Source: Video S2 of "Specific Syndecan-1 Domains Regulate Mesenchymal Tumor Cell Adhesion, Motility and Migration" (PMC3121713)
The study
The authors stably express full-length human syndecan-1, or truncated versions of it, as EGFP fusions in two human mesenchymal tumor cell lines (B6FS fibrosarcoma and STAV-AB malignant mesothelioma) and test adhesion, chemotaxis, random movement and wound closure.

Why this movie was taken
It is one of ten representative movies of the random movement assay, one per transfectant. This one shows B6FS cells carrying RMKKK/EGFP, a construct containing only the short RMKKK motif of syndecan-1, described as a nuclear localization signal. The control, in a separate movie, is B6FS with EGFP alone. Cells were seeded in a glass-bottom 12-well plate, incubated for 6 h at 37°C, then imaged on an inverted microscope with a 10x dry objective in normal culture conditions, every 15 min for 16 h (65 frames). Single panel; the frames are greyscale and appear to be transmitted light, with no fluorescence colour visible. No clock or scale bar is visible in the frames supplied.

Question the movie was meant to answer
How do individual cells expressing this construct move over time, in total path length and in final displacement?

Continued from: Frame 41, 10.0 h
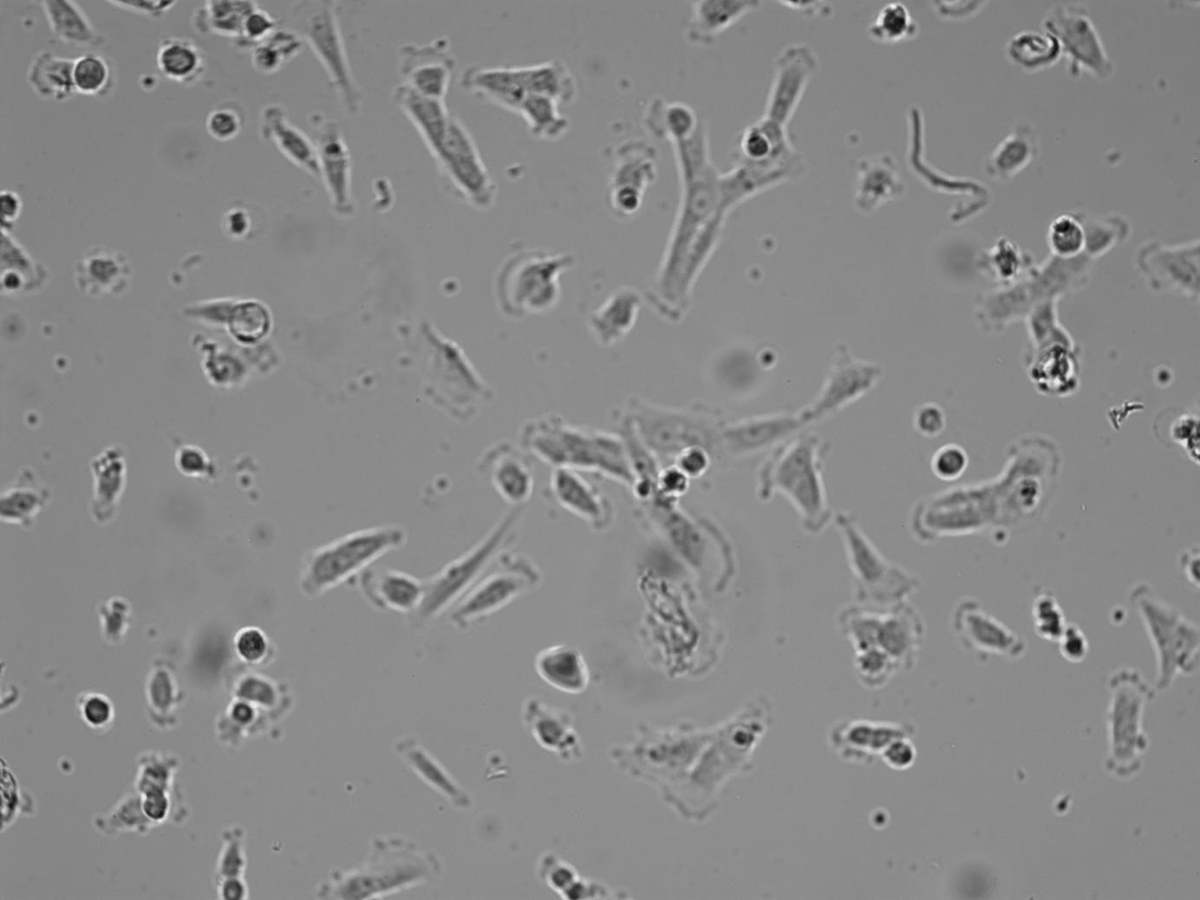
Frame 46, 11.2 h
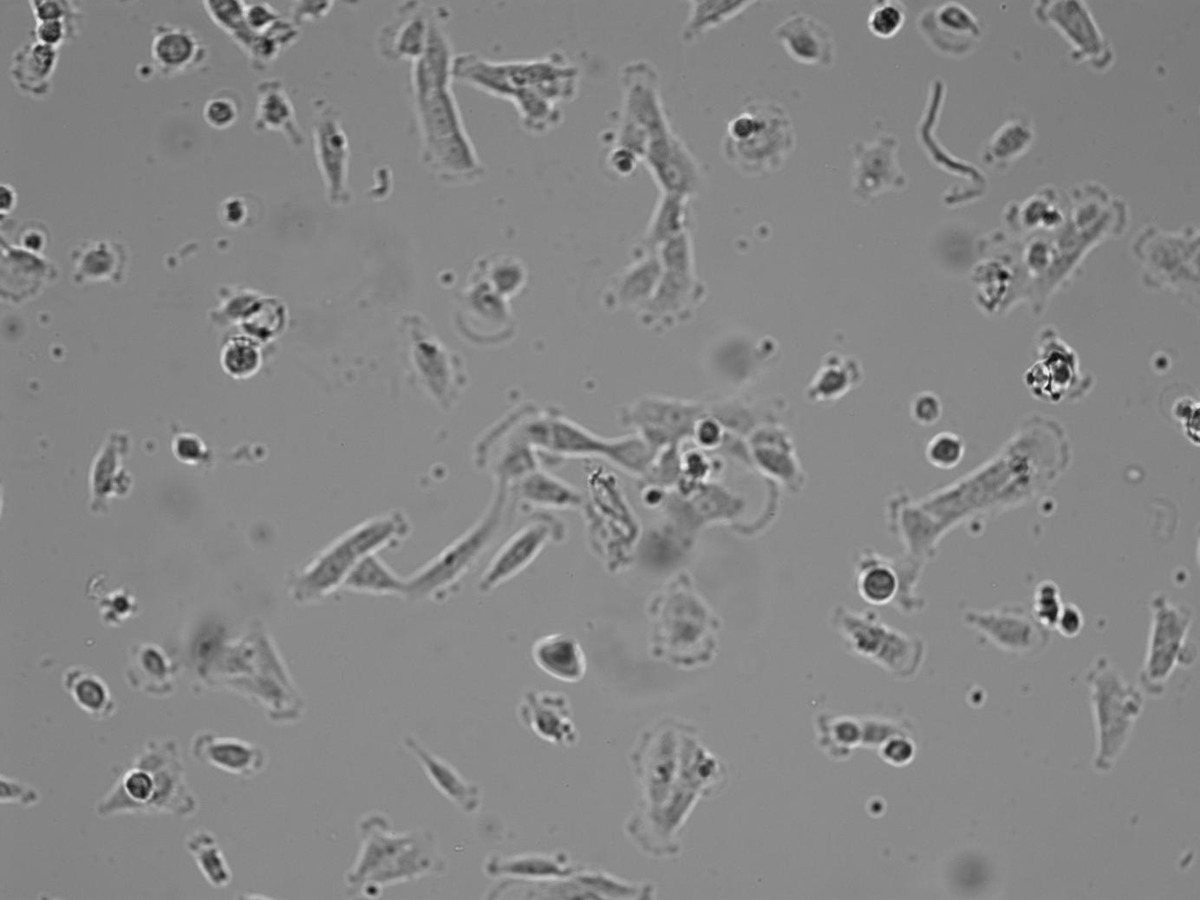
The cells are rejoining chains by reaching out, but tension still snaps the links. The oval cell that broke from its spindle left of the central clump reconnects by 10.5 h, making a chain out to the left-hand spindles, so junction failure is reversible. On the clump's other side, the triangular cell joins by 10.2 h, stretches to a point by 11.0 h, then recoils to an oval within 15 min. The three-armed group's right arm thins to a thread by 10.5 h and is gone by 11.0 h, and its lower end joins a small neighbour and fans out.

Daughters recover quickly: the two-lobed lower-edge cell gives elongated, flattened bodies by 10.5 h. The far-side round cell becomes two bodies by 10.5 h, supporting mitosis. Right of the clump, a spread cell rounds by 11.0 h and shows a dark midline band, possibly a metaphase plate. The broad pair beside it extends a front into the vacated area, adding modest displacement.

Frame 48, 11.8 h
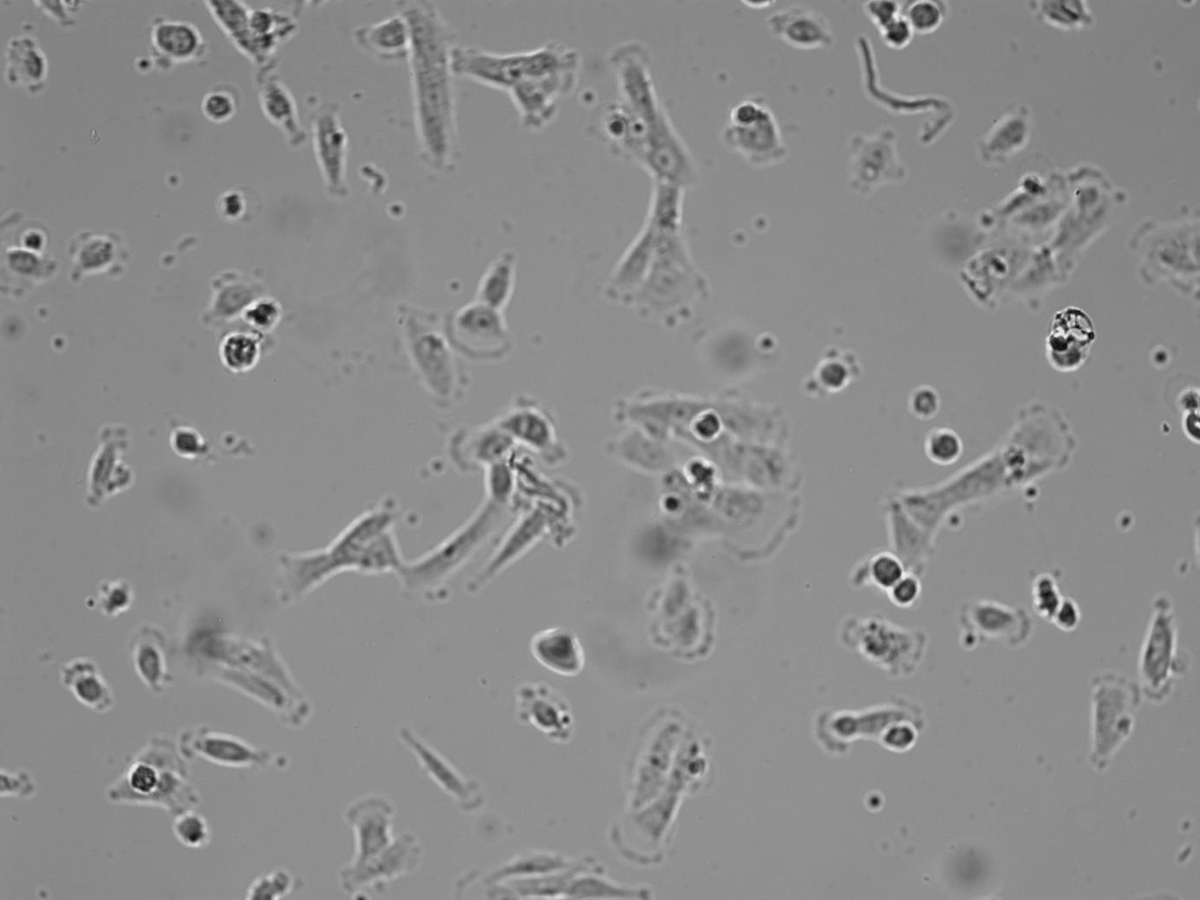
The cells complete another division while the chain again fails at its weakest link. Right of the clump, the rounded cell with the dark midline band stays a smooth ball at 11.5 h and is two touching, somewhat unequal bodies by 11.8 h. This supports the metaphase reading, with cleavage within about 45 min of rounding.

Left of the clump, the bridging cell is drawn into a thin neck by 11.5 h, then lets go. It recoils into a compact body against its partners, while the clump cells stay put and flatten. Their lower-right lamella broadens outward. Unequal grip probably decides which side snaps back, and here the anchored clump wins. Drifting debris now covers part of the chain.

The broad pair's front draws back by 11.5 h but spreads again by 11.8 h, as a triangular end that reaches the new daughters, so protrusion there shuttles and does not simply fail. Nearby, a tapered cell shortens to an oval. Above the chain, a rounded cell on a flat neighbour becomes a short spindle, regaining polarity without travelling.

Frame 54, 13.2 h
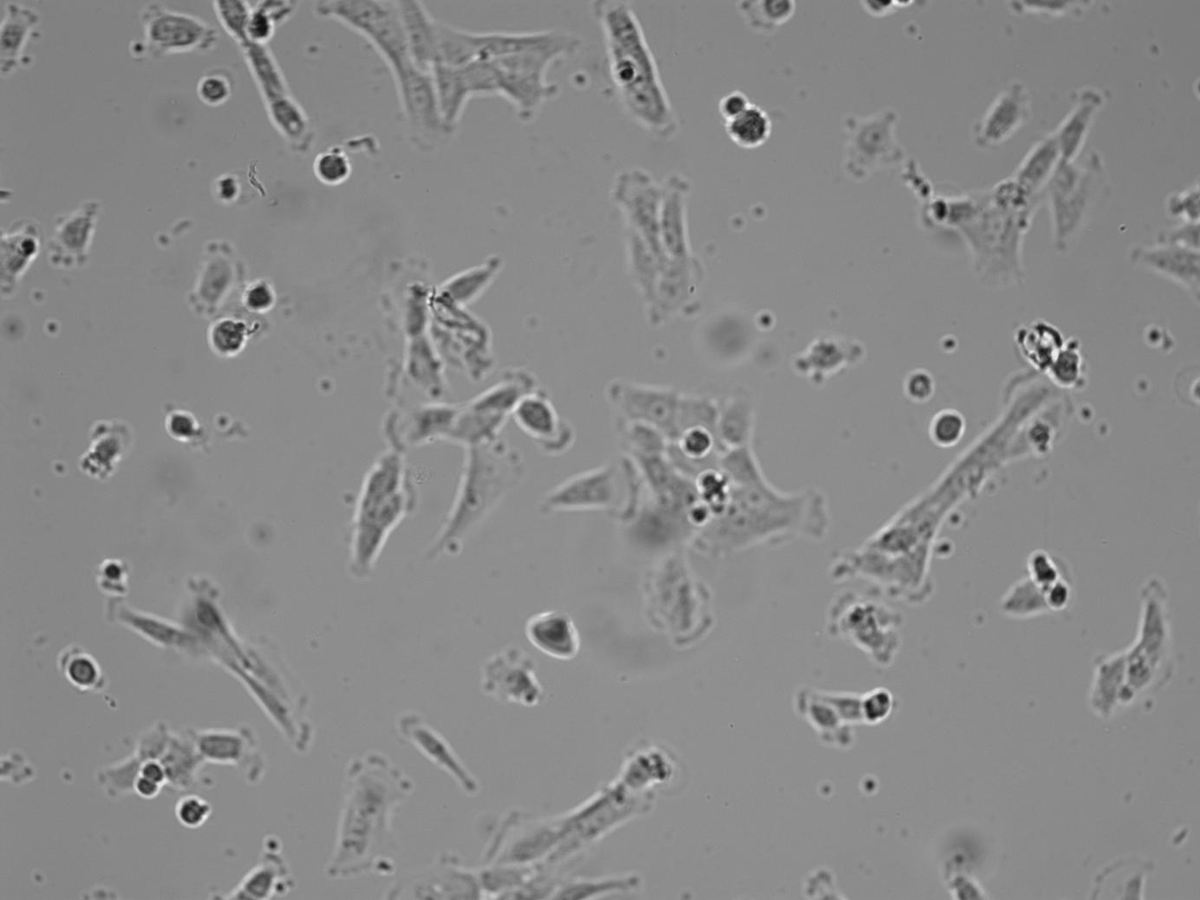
A second cell now crawls persistently. The right-hand lower spindle in the chain left of the clump lets go by 12.2 h, then carries a crescent lamella ahead of a narrow tail, advancing until it meets the clump by 13.2 h. Its body gains a little under two cell diameters in 1.2 h, about the same speed as the earlier crawler right of centre, though for a shorter run. Sustained actin assembly at one end, with the rear released, is probably why this travel exceeds recoil.

The clump loses its broad lower-right lamella, which narrows to a point and restarts as a small fan on a new heading by 13.0 h. Its newly concave edges suggest contractile actin bundles between anchored corners.

Above it, the stretched neck parts by 12.5 h, and both cells recoil apart. The recent daughters right of the clump appear to merge into the long neighbour's end, where the last round body flattens by 13.2 h, probably one respreading. Toward the left margin, a rounded cell cleaves into two lobes at 12.0 h but is one body of its former outline size by 13.0 h, so its furrow probably regressed. Near the lower edge, the broad pair stretches and swings round to join cells there, so contact still redirects many paths.

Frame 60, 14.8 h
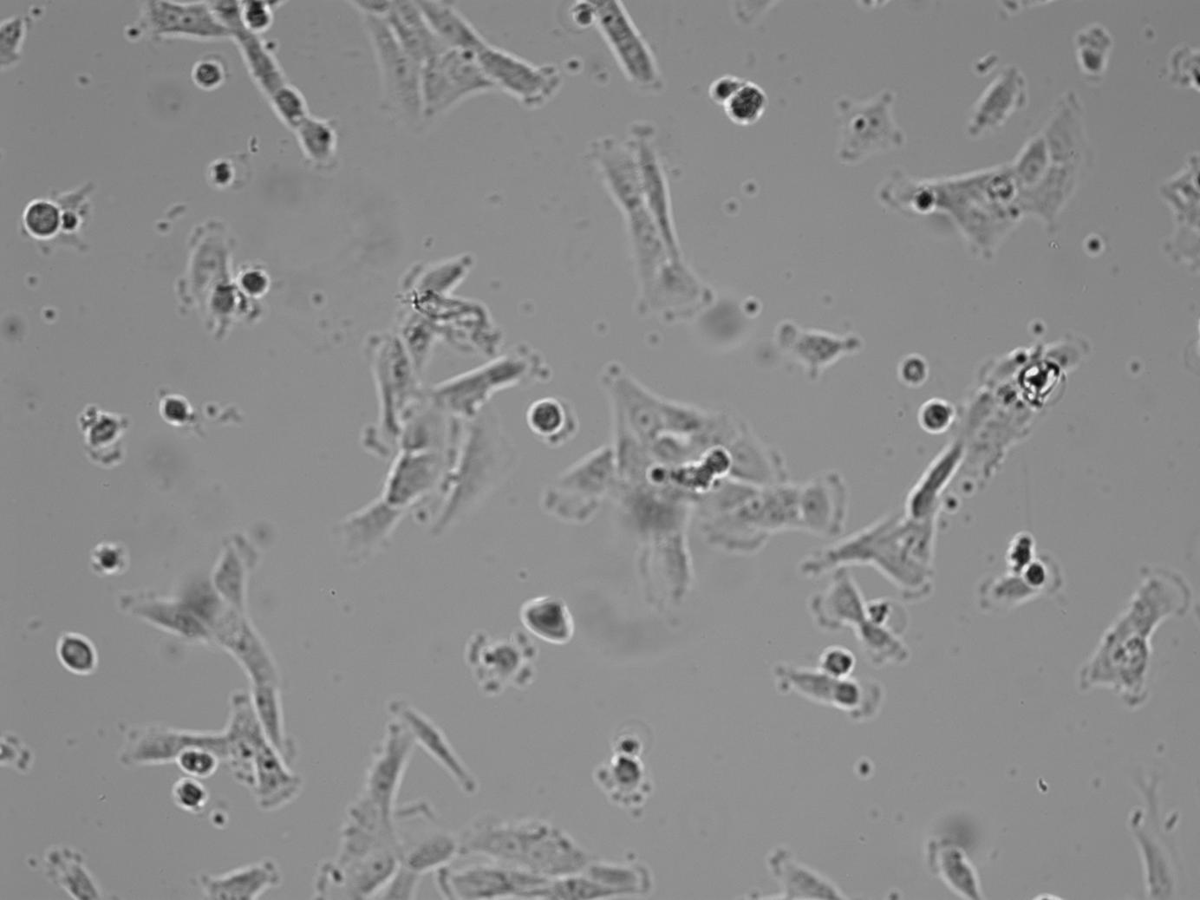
The second crawler's run ends at contact. The cell that reached the clump loses its crescent front there, rounds up within a broad skirt by 14.0 h, and by 14.8 h spreads a lamella away from the clump while still touching it. This resembles contact inhibition of locomotion, known in other fibroblast-like cells (PMC2927909), in which contact suppresses protrusion on the touching side; whether it will crawl away is not yet clear.

In the chain to its left, the oval end cell lets go by 13.8 h and stays a smooth ball for an hour without cleaving, so either detachment or mitotic entry fits. The left-hand spindle instead joins the chain.

Near the lower edge, the long unit's neck parts by 14.0 h, leaving a granular ball while its partner recoils and spreads. Elsewhere, two lower-left groups link up, and the parallel pair above centre lengthens with little travel. At upper left, a ball meets a spindle's tip and flattens by 14.8 h, suggesting that adhesion recovers.

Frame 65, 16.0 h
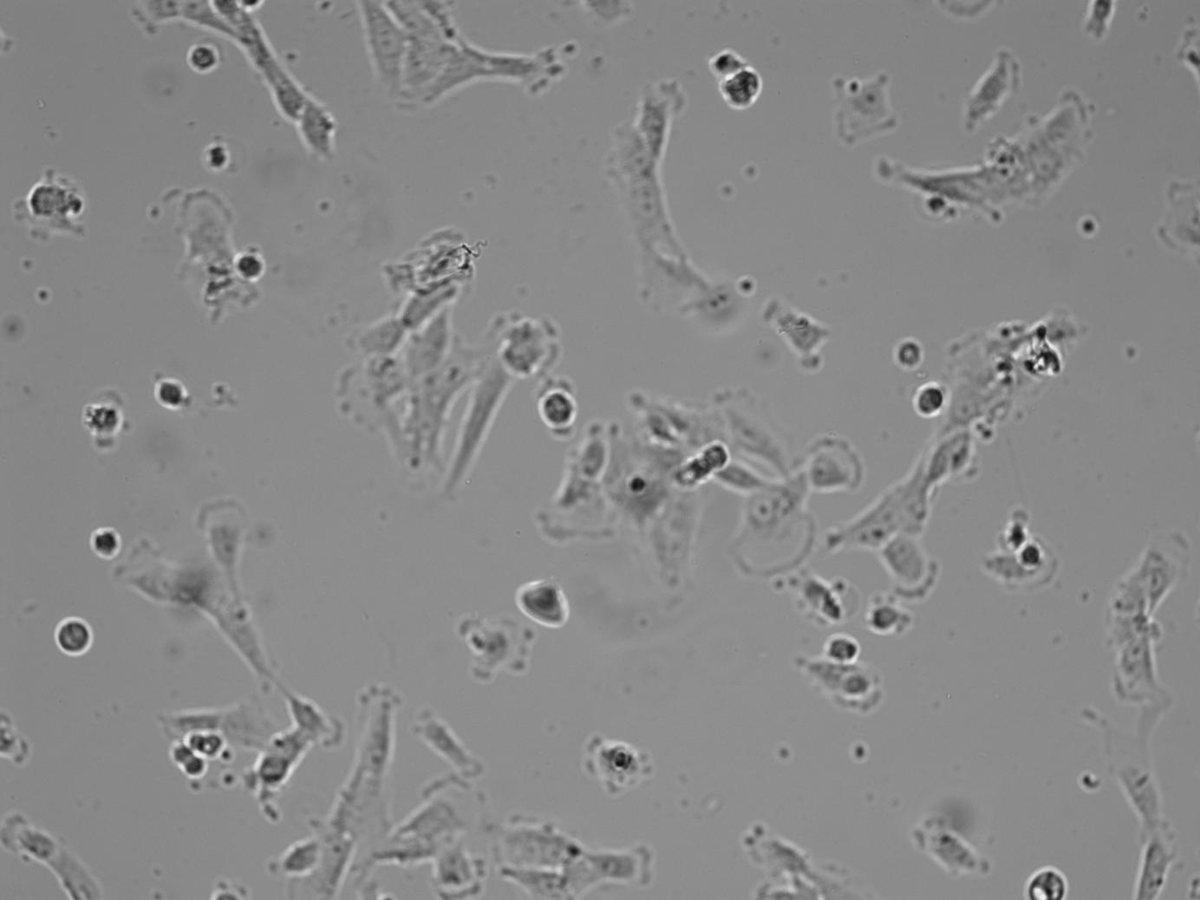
The cells end as they have moved throughout, with vigorous protrusion but little displacement. The former crawler does not leave the clump. By 15.2 h it stretches along the clump's edge, and between 15.8 and 16.0 h its upper end and the clump's nearby peak both draw back, while its lamella away from the clump persists. Contact probably biased where it protruded, but adhesion held it, so contact inhibition of locomotion is incomplete at best. On the other side, a clump cell steadily expands a smooth, rounded lamella, probably through sustained actin assembly, but its body stays put.

The ball beside the left chain has not cleaved after about two hours; detachment now seems likelier than mitosis, though mitotic arrest is possible. Farther right, a bridging spindle rounds up by 15.2 h and respreads into a link by 15.8 h.

Much path length thus comes from reversible shape change and recoil. Whether RMKKK causes this requires the EGFP control.

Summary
These B6FS cells turned adhesion, polarity and contraction into shape change far more than into travel. At 0 h most were round; many were probably weakly attached, and some had rounded for mitosis. By 2.5 to 6 h many had spread or become spindles, probably as integrin contacts withstood cortical tension, but they often rounded up again. Division ran alongside. The clearest cases were a rounded cell that cleaved by 6.8 h, a spindle that rounded by 8.0 h and gave two daughters by 8.5 h, and a cell with a midline band at 11.0 h that was two cells by 11.8 h.

From about 6 h, cells increasingly joined into chains and clumps. Neighbours stretched the links into necks that parted (5.2, 9.8 to 10.0, 12.5 h), and the freed cells recoiled, probably under myosin tension; some links re-formed. Two cells crawled persistently behind a crescent lamella. One, right of centre, gained about three and a half round-cell diameters from 4.2 to 6.8 h, stalled as a spindle with an anchored tail, then ran into the far-side cluster by about 9.5 h. The other moved a little under two diameters from 12.0 to 13.2 h and stayed at the clump. By 16 h broad multicellular groups dominated, though some cells were still round.

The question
The movie answers this partly. Once the shared drift is removed, objects that could be followed for 2 h had a median path of about one round-cell diameter but a median displacement of about a third of that. Over 4 h the median path was nearly two diameters, while displacement stayed at about a third of a diameter. Most movement was therefore confined back-and-forth, not slow migration. The earlier crawler kept about 90% of its path as displacement, so persistence is possible but rare. These figures favour cells that stay separate and keep their size, and joined cells count as one object.

The shared drift adds up to about six diameters of a large round cell over 16 h, nearly constant in direction. It must be subtracted, or stationary cells will appear to migrate. Divisions and contacts also break tracks. In Video S1, a companion field whose construct could not be confirmed here, the same measure gave nearly the same ratio of displacement to path. One field of each, without a scale, cannot show or exclude an RMKKK effect.

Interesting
1. Rear release may set the range. The first crawler stalled when its tail tip stayed fixed while its front still reached forward. A small spindle near the lower edge roughly doubled in length by 7.2 h, yet its centre moved only about one diameter by 13.5 h, then shifted further when a neighbour spread against it. Strong rear adhesion, or balanced protrusion at both ends, could hold such cells. Confidence is moderate. Paxillin and actin imaging, with traction measurements, would test this.

2. Single cells become chains. Links break and re-form, and both crawlers stopped at groups, so cell-cell contact may come to limit individual movement. Grouping is clear; its cause is not, because division also adds neighbours. N-cadherin blockade and sparse seeding, in RMKKK and EGFP cells, would separate these.

3. Cleavage that seems to reverse, and cells that never spread. Two round cells showed two lobes (5.2 and 12.0 h), then returned to one body with the parent's outline size, which suggests furrow regression; an optical overlap is less likely but possible. In normal cells, integrin adhesion is needed to finish cytokinesis (PMC3741384), so weak grip is a candidate cause. Separately, at least two small round cells stayed round for 16 h while moving no more than about a third of their own diameter, so they are stuck down, not loose, and may be non-viable or arrested. Nuclear and viability dyes, with per-cell EGFP measurement, would test whether either follows construct level.

